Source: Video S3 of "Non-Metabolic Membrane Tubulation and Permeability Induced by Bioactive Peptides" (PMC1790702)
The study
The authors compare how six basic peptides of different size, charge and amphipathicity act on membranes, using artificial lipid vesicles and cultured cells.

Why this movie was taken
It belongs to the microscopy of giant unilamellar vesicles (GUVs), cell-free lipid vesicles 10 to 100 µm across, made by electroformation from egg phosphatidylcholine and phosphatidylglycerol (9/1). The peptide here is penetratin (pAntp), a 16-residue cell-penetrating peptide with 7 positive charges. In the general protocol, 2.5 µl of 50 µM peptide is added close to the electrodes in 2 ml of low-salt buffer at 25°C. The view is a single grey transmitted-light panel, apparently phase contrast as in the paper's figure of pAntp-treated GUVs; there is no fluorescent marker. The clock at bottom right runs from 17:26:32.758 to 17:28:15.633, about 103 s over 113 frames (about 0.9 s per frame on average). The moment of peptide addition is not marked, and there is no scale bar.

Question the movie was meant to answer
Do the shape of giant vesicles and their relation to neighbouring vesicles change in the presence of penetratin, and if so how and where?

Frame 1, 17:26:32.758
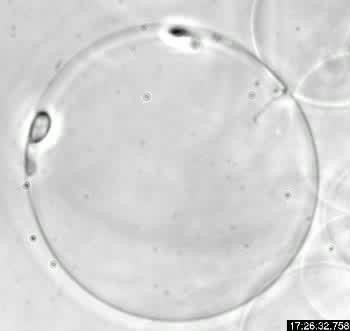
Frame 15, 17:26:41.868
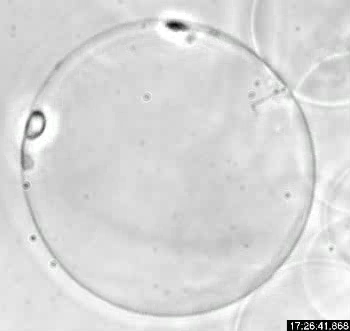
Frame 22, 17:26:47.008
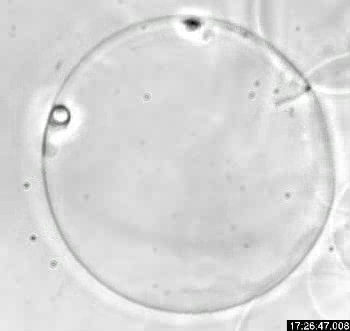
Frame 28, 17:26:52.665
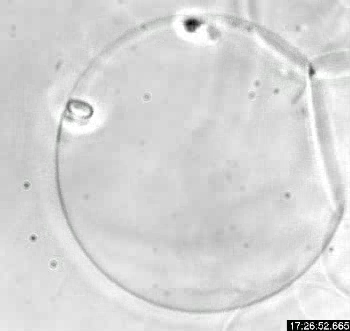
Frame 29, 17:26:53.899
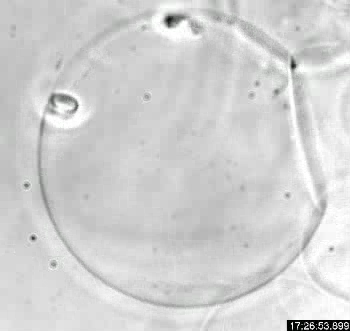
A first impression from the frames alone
A separate grey lipid patch fades away as the first contacts flatten. Frames: the notes do not describe this patch. It is clear at frames 1-17, travels with the wall (so it is not a speck on the optics), pales at frames 20-23 and cannot be seen by frame 26. Nearby, the wall keeps a dark stretch. The timing overlaps the first flattening, when a sphere at constant volume needs extra membrane area. Inference: the patch may be a reserve that spread into the bilayer, which would be the only candidate source in the movie that visibly disappears. The neighbouring loop also turns in this interval, so rotation out of focus is a strong alternative.

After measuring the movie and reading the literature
Grey patch fades as the vesicle turns
In one giant vesicle a small grey patch on the inner wall fades from view in about six seconds as the vesicle slides towards its neighbours; the one similar spot on the same vesicle dims and recovers, so turning out of focus is more likely than lipid being used up, but this could not be tested directly.

The two tests that would settle this, a focus series and a labelled-lipid track, do not exist. What follows rests on one patch in one vesicle.

The movie shows a giant PC/PG vesicle, with small lipid bodies on its inner wall, moving against its neighbours in the presence of penetratin. The first reader saw a pale grey half-disc beside the left-hand loop fade as the first contacts flatten, and suggested a lipid reserve spreading into the bilayer, with rotation out of focus as a strong alternative.

The fading is real. The patch travels with the wall, so it is not dirt on the optics. Its contrast is 31-38 grey levels up to frame 19 and falls to 7 by frame 26, in about six seconds. The neighbouring dark wall stretch remains but shortens.

The rotation alternative fits better. The fade starts as the whole vesicle slides (2.4 px at frame 19, 7.2 at 20, 31 at 26). Both large attached bodies change aspect: the loop goes from lying along the wall to standing out from it, and the elongated top body becomes round and then shows two parts. The one comparable grey spot, beside the top body, dims from about 64 to 34 at frames 22-23 and reaches 63 again at frame 30. A grey dip beside the dark stretch is measurable again at frames 33-35, 13-14 levels against about -4 at the halo edge away from the wall.

Several measurements go against it. The comparator begins dimming before the patch, and recovers at frames 24-26 while the patch is still fading. It loses about half its contrast, the patch about four fifths. The returning trace is only about 37% of the starting contrast and its identity is inferred. The wall around the patch becomes darker, so a simple loss of focus there is not shown. The dark stretch shortens towards the loop, which leaves merging with the loop possible.

The reserve reading is not supported but not excluded. The tracked right wall keeps its curvature to frame 23, but other contacts change by eye at frames 21-22, so the order of events is not established. The full contact would need 670-1,200 px2, some 7-15 layers of the patch, whereas a small early contact would need only 94 px2.

None of 3 other vesicle movies shows such a loss. The paper uses this movie only to show adhesion, and Figures 2 and 3 do not show this vesicle. Resorption of inward buds as an area reserve is known under osmotic swelling (PMC10859933). I rate the finding as probably optical and of low interest.

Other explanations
1. Patch drawn into or merged with the loop, about 0.17. For: the dark stretch shortens towards the loop; the loop later opens into a tube with a small round body. Against: patch-to-loop spacing stays near 12.5 deg at frames 19-25.
2. Lipid reserve absorbed to supply area for flattening, about 0.12. For: coincides with first contact; the patch does not regain its starting contrast. Against: the comparator recovers; a trace returns; area budget: a contact of half-chord 65-75 px on a 147 px sphere at constant volume needs 670-1,200 px2, against a projected patch of about 75-100 px2, so roughly 7-15 bilayers. Counter to that: an early contact of half-chord 40 px needs only 94 px2, within one or two layers, and initial slack is unknown, so the budget does not exclude it. Loop, top body and filament are other possible sources.
3. Loop's bright halo covering the patch, about 0.03 alone. Halo level is 234-244 over frames 19-25 with no steady rise while contrast falls more than threefold; it may help from frame 26 (248-254).
4. Compression or display, about 0.03. By eye the fixed specks and dark stretch stay clear while the patch pales; this was not measured, and block noise around the moving wall rises from frame 20.

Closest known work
Nearest: PMC10859933 (opened at passages): inward buds on giant vesicles, some resorbed to supply area when the vesicle swells. Same idea as the reserve inference; differs in osmotic drive, no peptide or adhesion, counted buds and radii. 
PMC6510758 (opened at passages): deliberately added lipid lamella reservoirs that stabilise bilayers during deformation. 
PMC6081385 (opened at passages): electroformed charged (DOPC/DOPG) vesicles with inward buds and tubes, and an inflation step to 'pull out membrane folds'; such folds occur without peptide. 
PMC1790702 (opened): pAntp adhesion and tubes, no patch loss. 
Left as new: only the description of one fading patch, with no mechanism shown. I found no paper describing it in peptide-induced adhesion; searches cover titles and abstracts only.

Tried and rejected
Free-arc circle radius (155 falling to 145 px) as volume or focus gauge: arc too short, vesicle not circular. Whole-image sharpness: jumps at frames 16 and 31 look like compression keyframes. Patch against adjacent wall at frames 13-18: contaminated by a fixed speck, so lumen reference used. Right-wall ridge trace from about frame 24: jumps between double edges. Patch value at frame 29: mis-lock. Claim that the fade precedes flattening: withdrawn to 'not established', since other contacts change by eye at frames 21-22. Small round body at frames 90-113 as the returned patch: continuity not traceable.

